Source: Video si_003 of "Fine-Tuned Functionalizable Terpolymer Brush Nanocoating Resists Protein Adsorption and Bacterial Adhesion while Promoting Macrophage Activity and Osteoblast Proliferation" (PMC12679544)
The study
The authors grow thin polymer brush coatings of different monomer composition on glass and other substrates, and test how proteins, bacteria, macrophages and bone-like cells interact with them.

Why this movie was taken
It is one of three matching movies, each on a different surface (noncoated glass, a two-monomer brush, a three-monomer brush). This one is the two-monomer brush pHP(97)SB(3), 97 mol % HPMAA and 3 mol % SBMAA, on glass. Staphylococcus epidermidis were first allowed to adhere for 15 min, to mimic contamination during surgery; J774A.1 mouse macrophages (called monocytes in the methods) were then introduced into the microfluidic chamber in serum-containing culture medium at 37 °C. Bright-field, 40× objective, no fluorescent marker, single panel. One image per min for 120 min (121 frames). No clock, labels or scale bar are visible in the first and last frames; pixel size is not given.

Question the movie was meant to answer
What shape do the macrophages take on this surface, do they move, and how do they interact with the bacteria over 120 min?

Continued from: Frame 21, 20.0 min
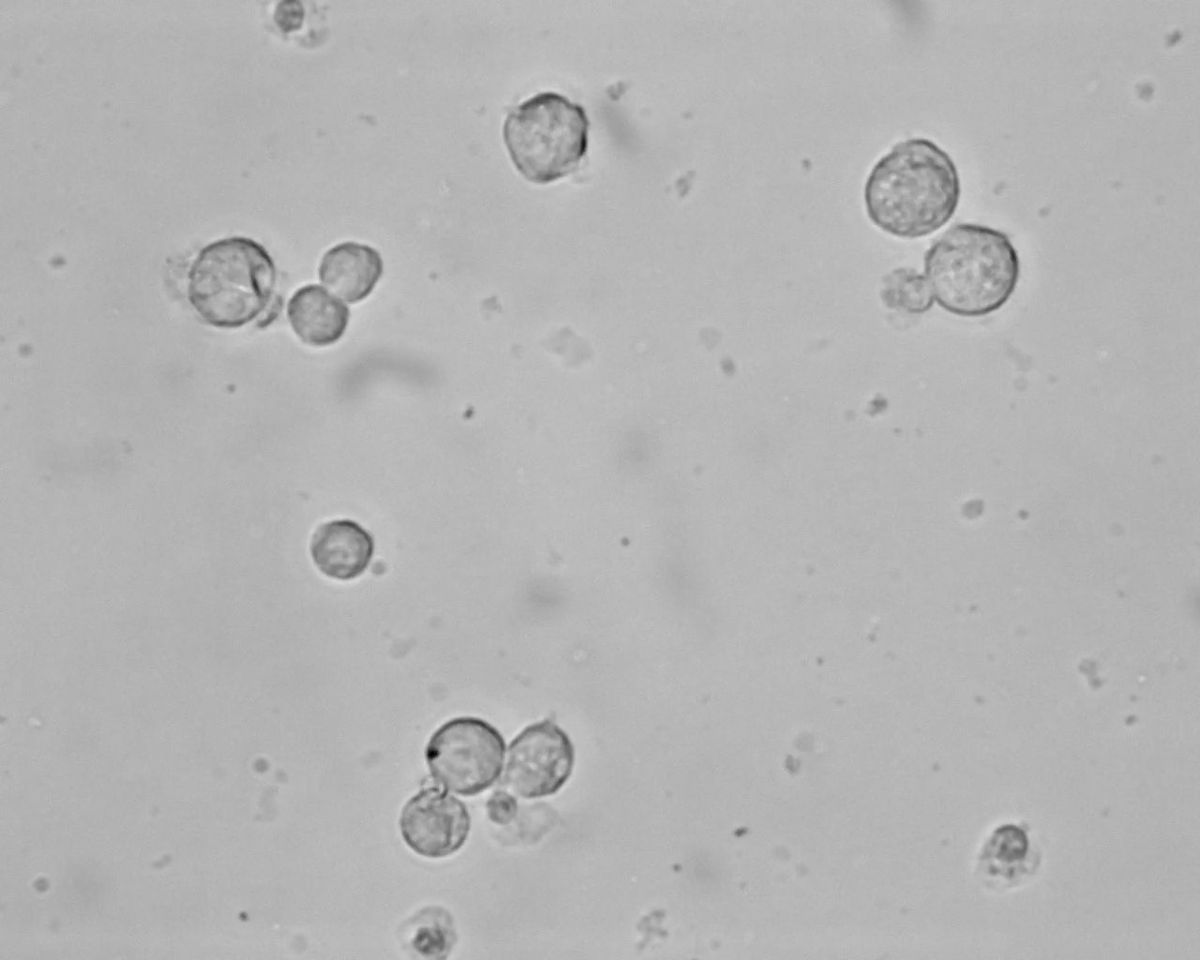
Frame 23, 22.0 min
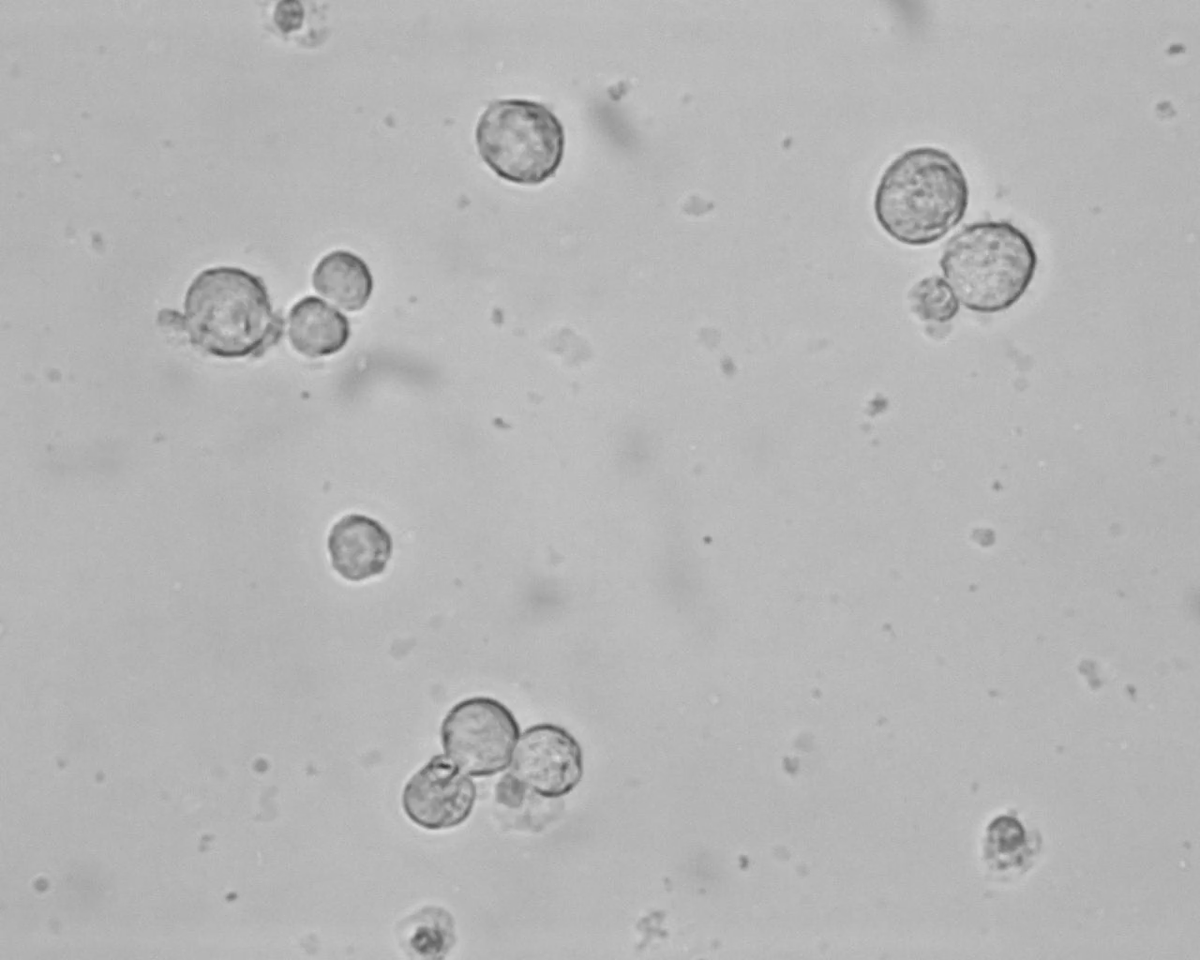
The clearest event is in the trio, where the lower macrophage changes from round to pear-shaped between 21 and 22 min and extends a blunt tip toward the middle cell. The pale, curled remnant now lies within that tip's outline. Actin may be pushing membrane around it, as in an early phagocytic cup, but a cell bulging over or under the remnant would look the same. The middle cell's dark speck persists at 21 min and is gone at 22 min, so my hint of uptake weakens: a particle on a turning cell could simply have left focus.

The lone small cell turns knobby at 21 min and smooths again by 22 min, probably brief cortical contraction or blebbing. The round dot it moves across is a mark in the imaging system, not an object on the brush, so this is no encounter with a particle.

The large cell loses its inner crescent-shaped fold, while its diffuse lobe condenses into a necked knob, better fitting a bleb or attached fragment than a lamella. The upper central cell rounds up and moves about a third of a diameter, still without spreading.

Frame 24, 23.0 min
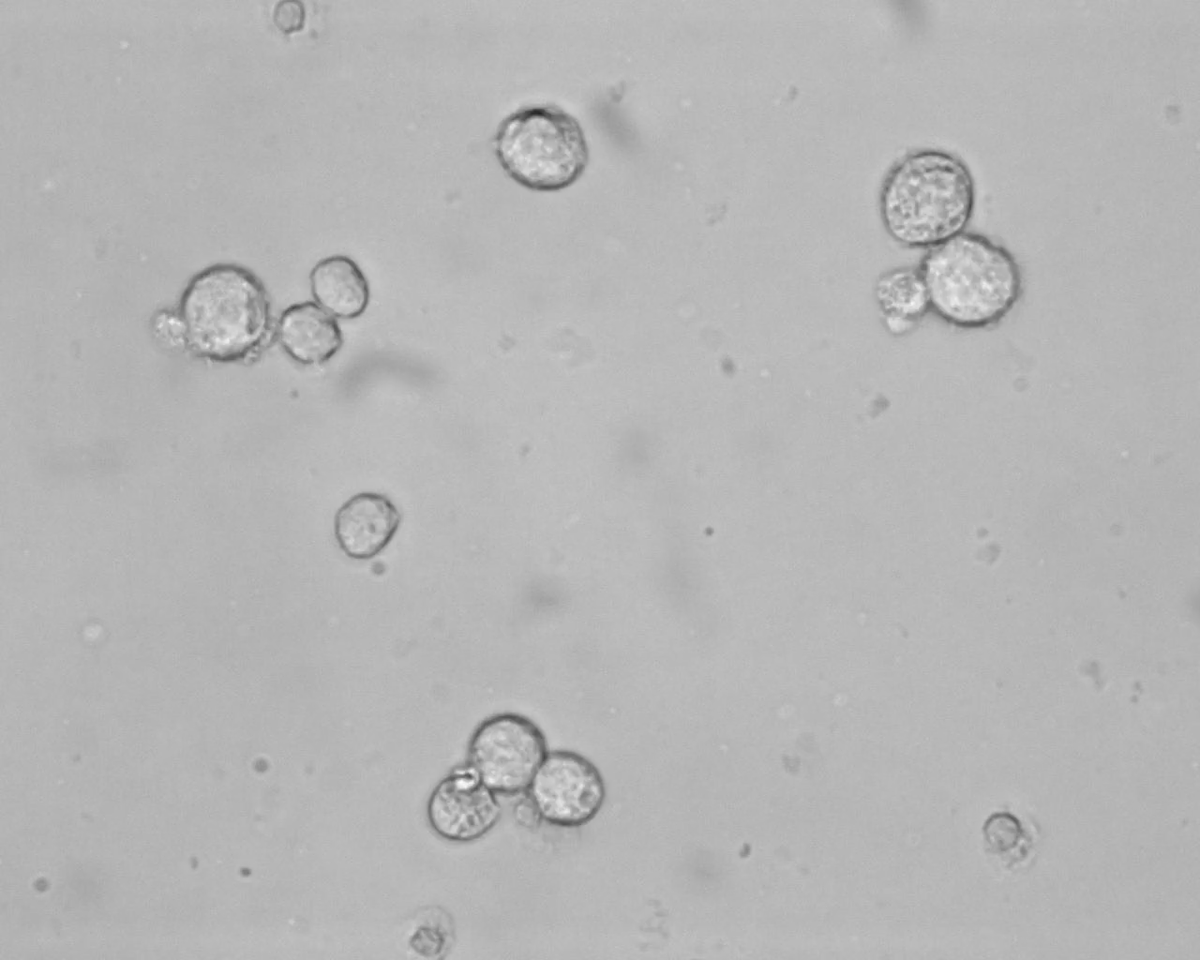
The trio's brief engagement with the curled remnant relaxes. The lower macrophage's pear-shaped tip has largely rounded back within a minute, with the remnant still at its junction with the middle cell. This weakens the phagocytic-cup reading; brief membrane bulging around trapped material fits at least as well. All three cells move together by about a third of a diameter, again as a unit.

The lone small macrophage shifts by about a third of a diameter in the same minute and becomes slightly pointed on one side. So short a step with no lamella fits rolling or a weak, unanchored protrusion better than crawling on stable adhesions.

In the far pair, the lower cell swings beneath its neighbour, carrying its small attached body. The small pair turns oval and angular, still without lamellae. Focus has shifted, so the brighter, grainier interiors and fainter specks do not show activation or bacterial clearance.

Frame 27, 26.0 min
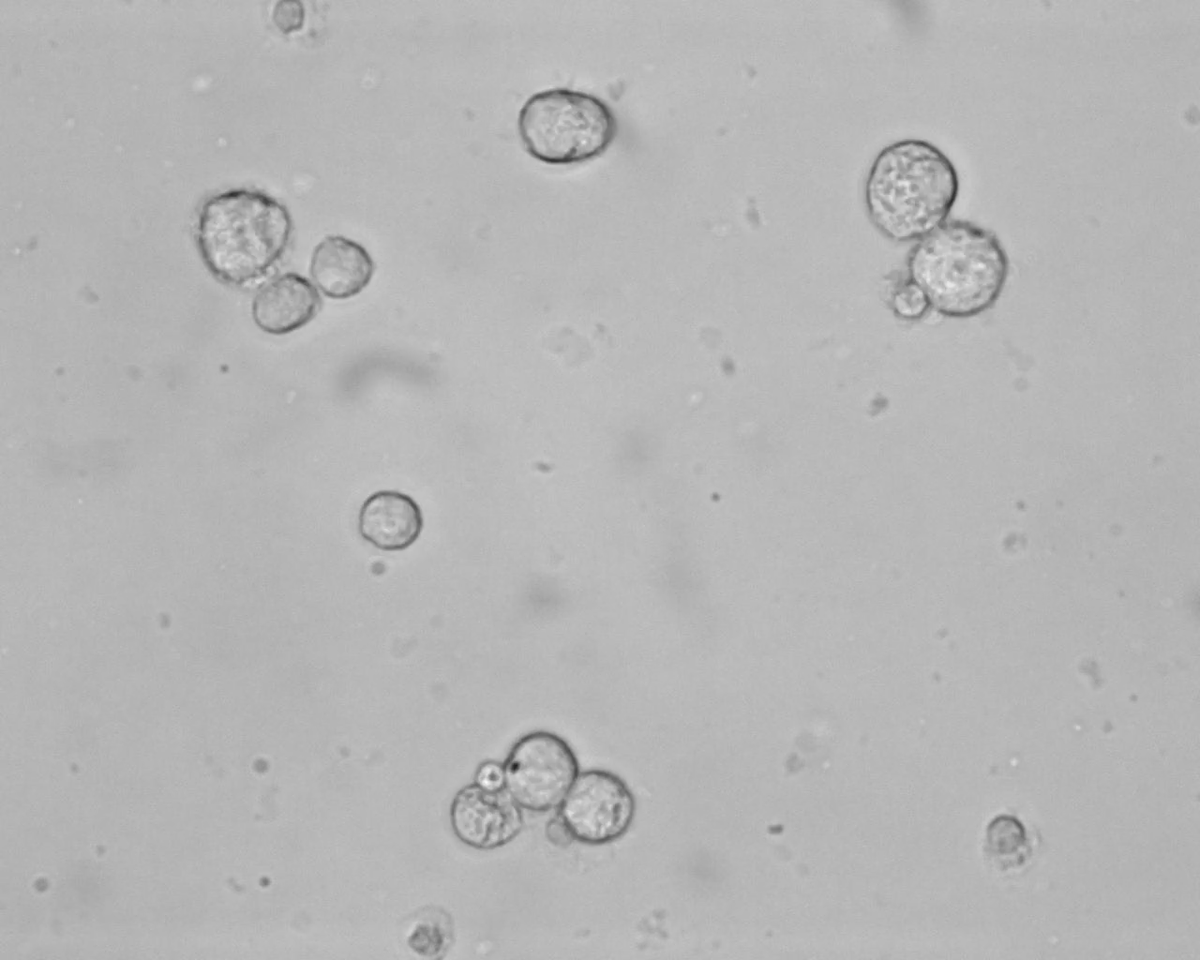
The large macrophage travels without spreading, moving almost one diameter over 3 min while staying nearly round. Its outer granular lobe fades by 26 min, but material persists on the side facing the small pair. The nearer cell of that pair follows partway and briefly tapers toward its partner at 25 min, so sticky membrane or debris may be tethering all three.

In the trio, the curled remnant becomes a distinct, round body outside both neighbouring cells by 25 min. This argues against completed ingestion and further weakens the phagocytic-cup reading at 22 min. The middle cell's dark speck, or a similar one, is back just inside its outline at 25 to 26 min and moves with it. That fits an attached or internalised particle passing through focus, though its identity and depth remain unknown.

The upper central cell compacts with fine edge projections at 24 to 25 min, then elongates within a minute; no lamella follows. The lone cell loses its point and rounds up.

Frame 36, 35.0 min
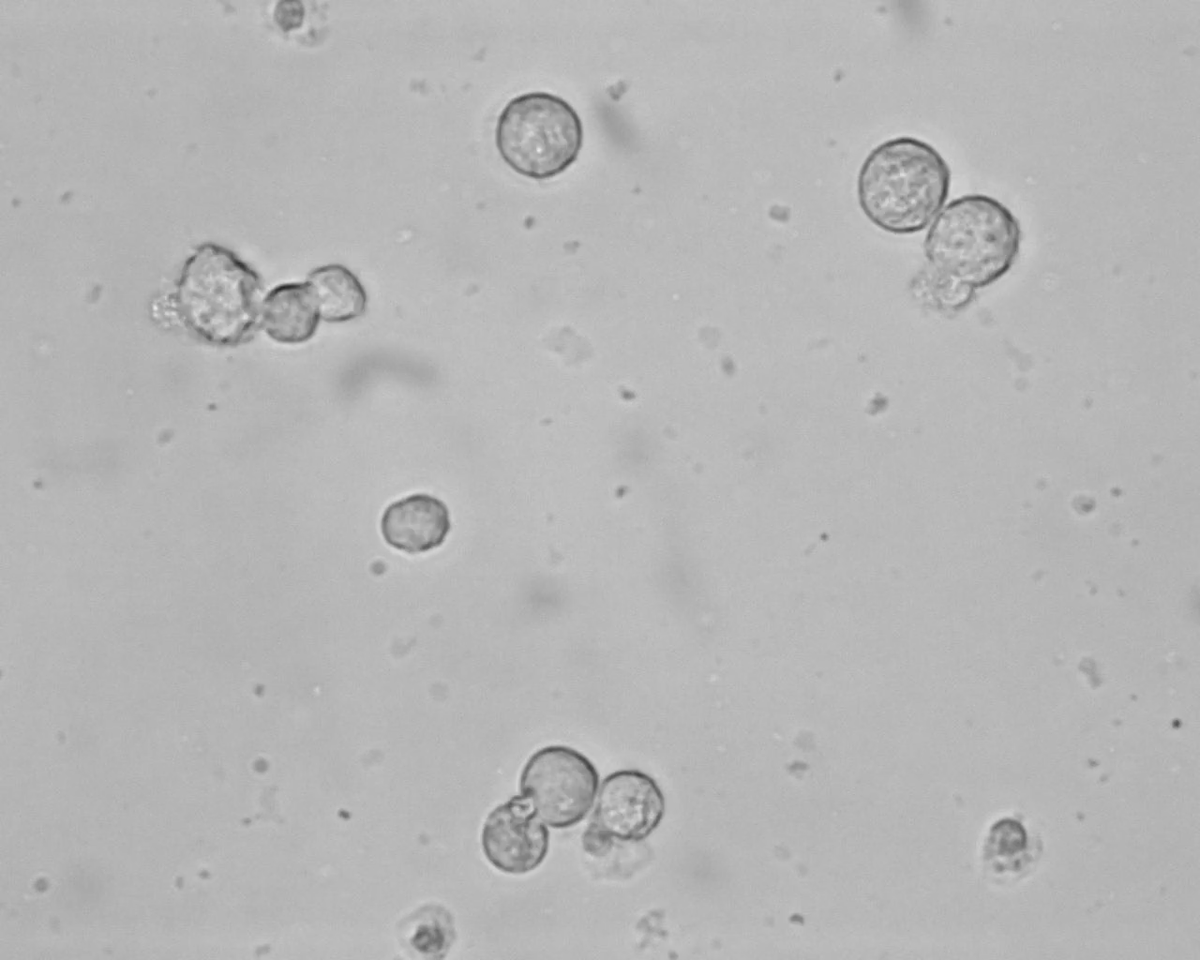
The large macrophage becomes the most active cell, but its activity still does not produce spreading. Its smooth outline turns scalloped from 29 min, throws up a short hooked projection at 33 to 34 min and loses it within a minute, leaving an angular cell. Probably actin-driven ruffling is pushing on membrane that finds no lasting anchorage, although blebbing or early injury could look similar. Its granular outer lobe is back by 28 min and persists, so its apparent loss at 26 min was not permanent retraction.

The small pair's partner overlaps its neighbour at 29 to 33 min, then swings to its far side by 34 min, lining up with the large cell.

In the trio, the round body becomes wedged between two cells by 34 to 35 min and overlaps one outline, which suggests squeezing or renewed engagement, not proven uptake. The middle cell's dark speck returns at its margin from 30 to 33 min, next to this body, and is gone again by 35 min, so the cell still carries it or repeatedly meets similar particles. Beside the third cell a pale veil persists, either thin membrane or debris. The upper central cell stays round from 28 min.

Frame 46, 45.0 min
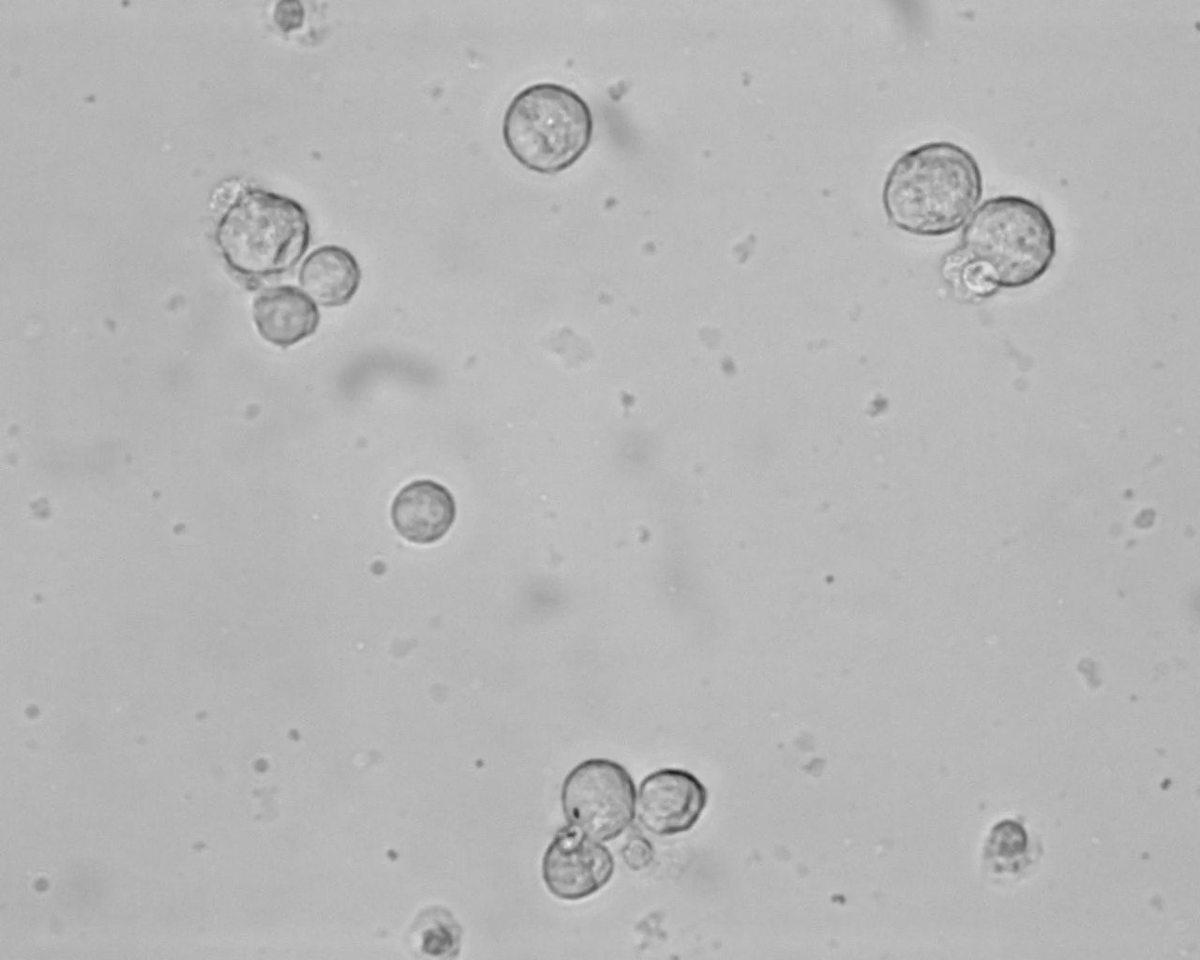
The macrophages keep rolling and rearranging on the brush rather than anchoring to it. The large cell loses its scalloped edge, becoming smoother and rounder by 45 min, which argues against progressive injury and fits transient ruffling or blebbing. It moves by nearly one diameter while its granular lobe swings round the margin, so the lobe is attached to the cell. The small pair's partner overlaps its neighbour from 36 to 43 min, then settles beside it by 45 min. All three now form a compact cluster, showing that cell-cell contacts can rearrange without breaking up the group.

The trio's lower cell swings beneath the middle cell, and from about 40 min the wedged body lies within its outline. The dark speck keeps returning at the middle cell's margin and by 45 min sits inside that cell's outline, near the junction. Capture is plausible, but stacking remains possible. The third cell's small companion body separates from it, so that contact was not uptake. The lone cell rounds up after 38 min. The trio, far pair and some loose specks shift broadly the same way, suggesting passive drift adds to active movement.

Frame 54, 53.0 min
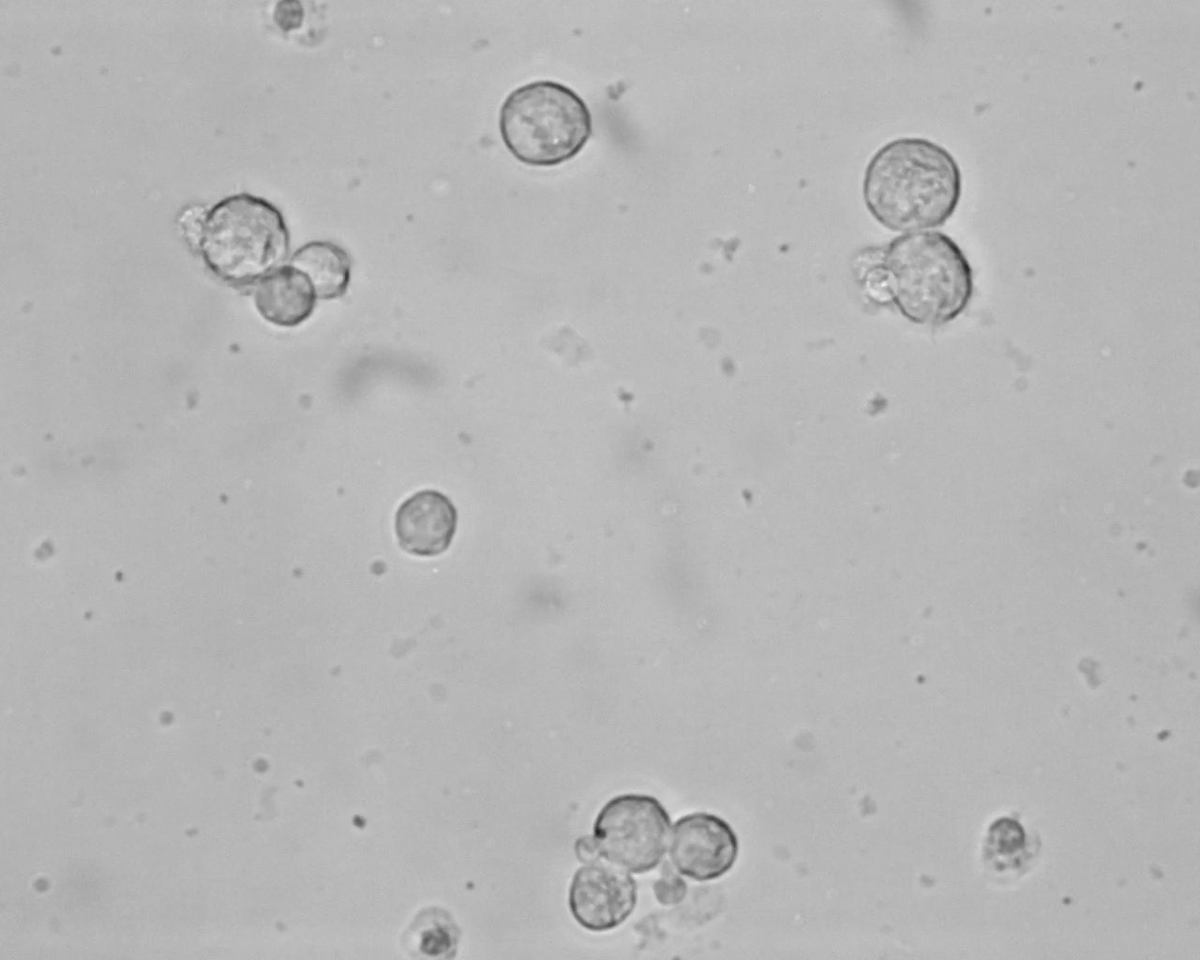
The small pair gives the clearest sign that these macrophages hold each other more firmly than the brush. Both cells become drawn out and angular at 47 to 48 min, and by 49 min one lies almost exactly over the other. The hidden cell reappears by 50 min, and both sit side by side against the large cell by 52 min. Stacking, not one cell engulfing the other, explains this, and the upper cell has probably lost most surface contact. The large cell ruffles again around 48 to 50 min, then smooths without spreading.

In the trio, the wedged body is now outside the lower cell, so the capture I considered plausible at 45 min was not completed. The dark speck remains at the middle cell's edge, uptake unproven. The third cell's companion body travels with the group, so it is probably still tethered.

The far pair pivots, carrying its attached vesicles, and shifts opposite to the trio, arguing against uniform flow. Only a few specks are truly fixed on the brush, and no macrophage reaches them, so their persistence says little about the cells' ability to clear staphylococci.

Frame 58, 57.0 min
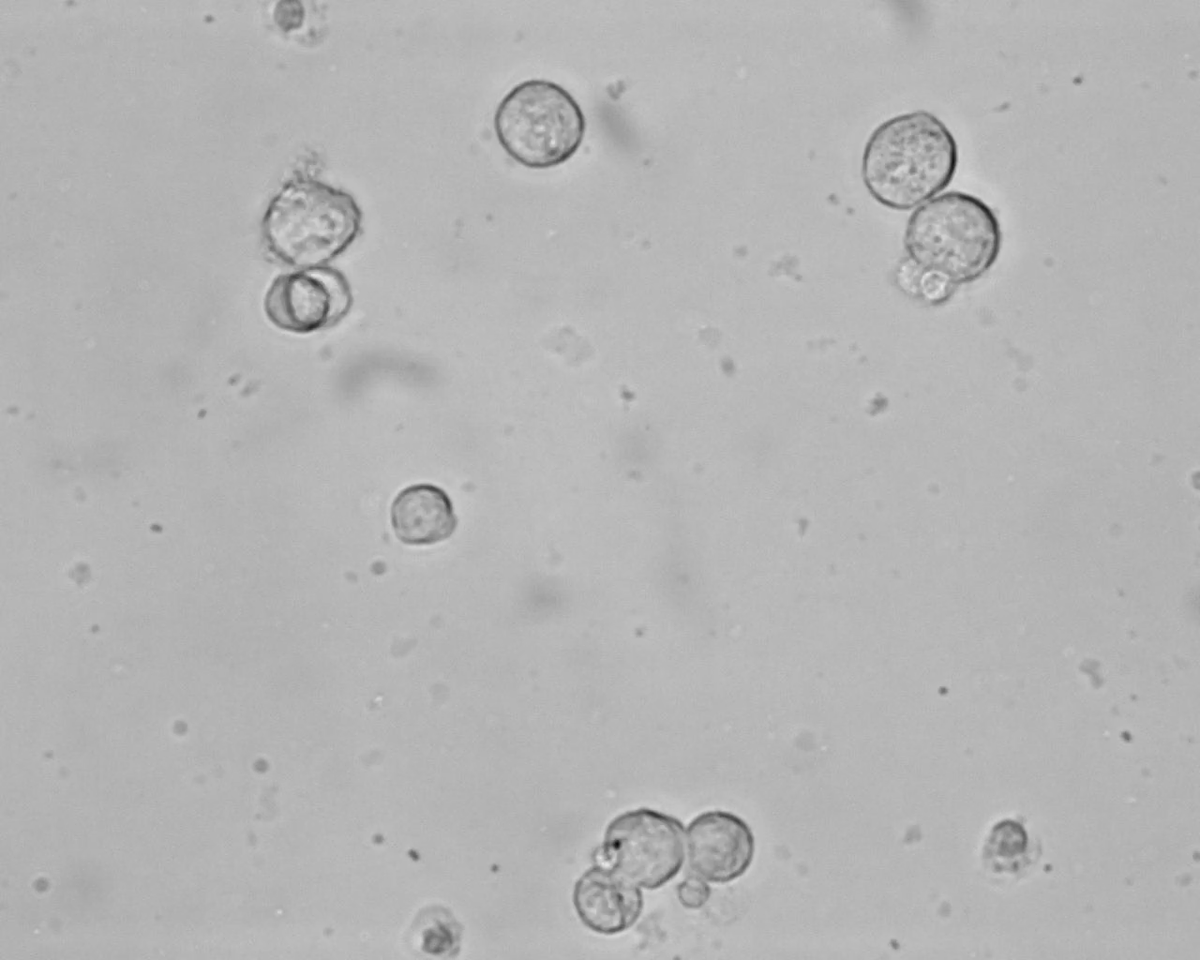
The macrophages keep pivoting on one another rather than gripping the brush. The small pair slides back into partial overlap: the two cells begin to overlap by 55 min, and by 57 min both outlines show through each other, so stacking recurs. The paler partner has a ragged edge and small point at 54 to 55 min, then smooths. The large cell travels about three-quarters of a diameter, its granular lobe turning with it, and becomes angular and ruffled from 55 min, probably another unanchored actin-driven reshaping.

In the far pair, the lower cell swings around its neighbour with its vesicles, fastest in the first minute.

In the trio, the middle cell's dark speck vanishes at 54 min, then lies inside its outline at 55 to 57 min, beside the wedged body that now overlaps its margin. Renewed capture is possible, but a particle above or below the cell would look the same.

Several small dark specks wander in differing directions while others stay fixed, so any staphylococci among the movers are loosely held or free.

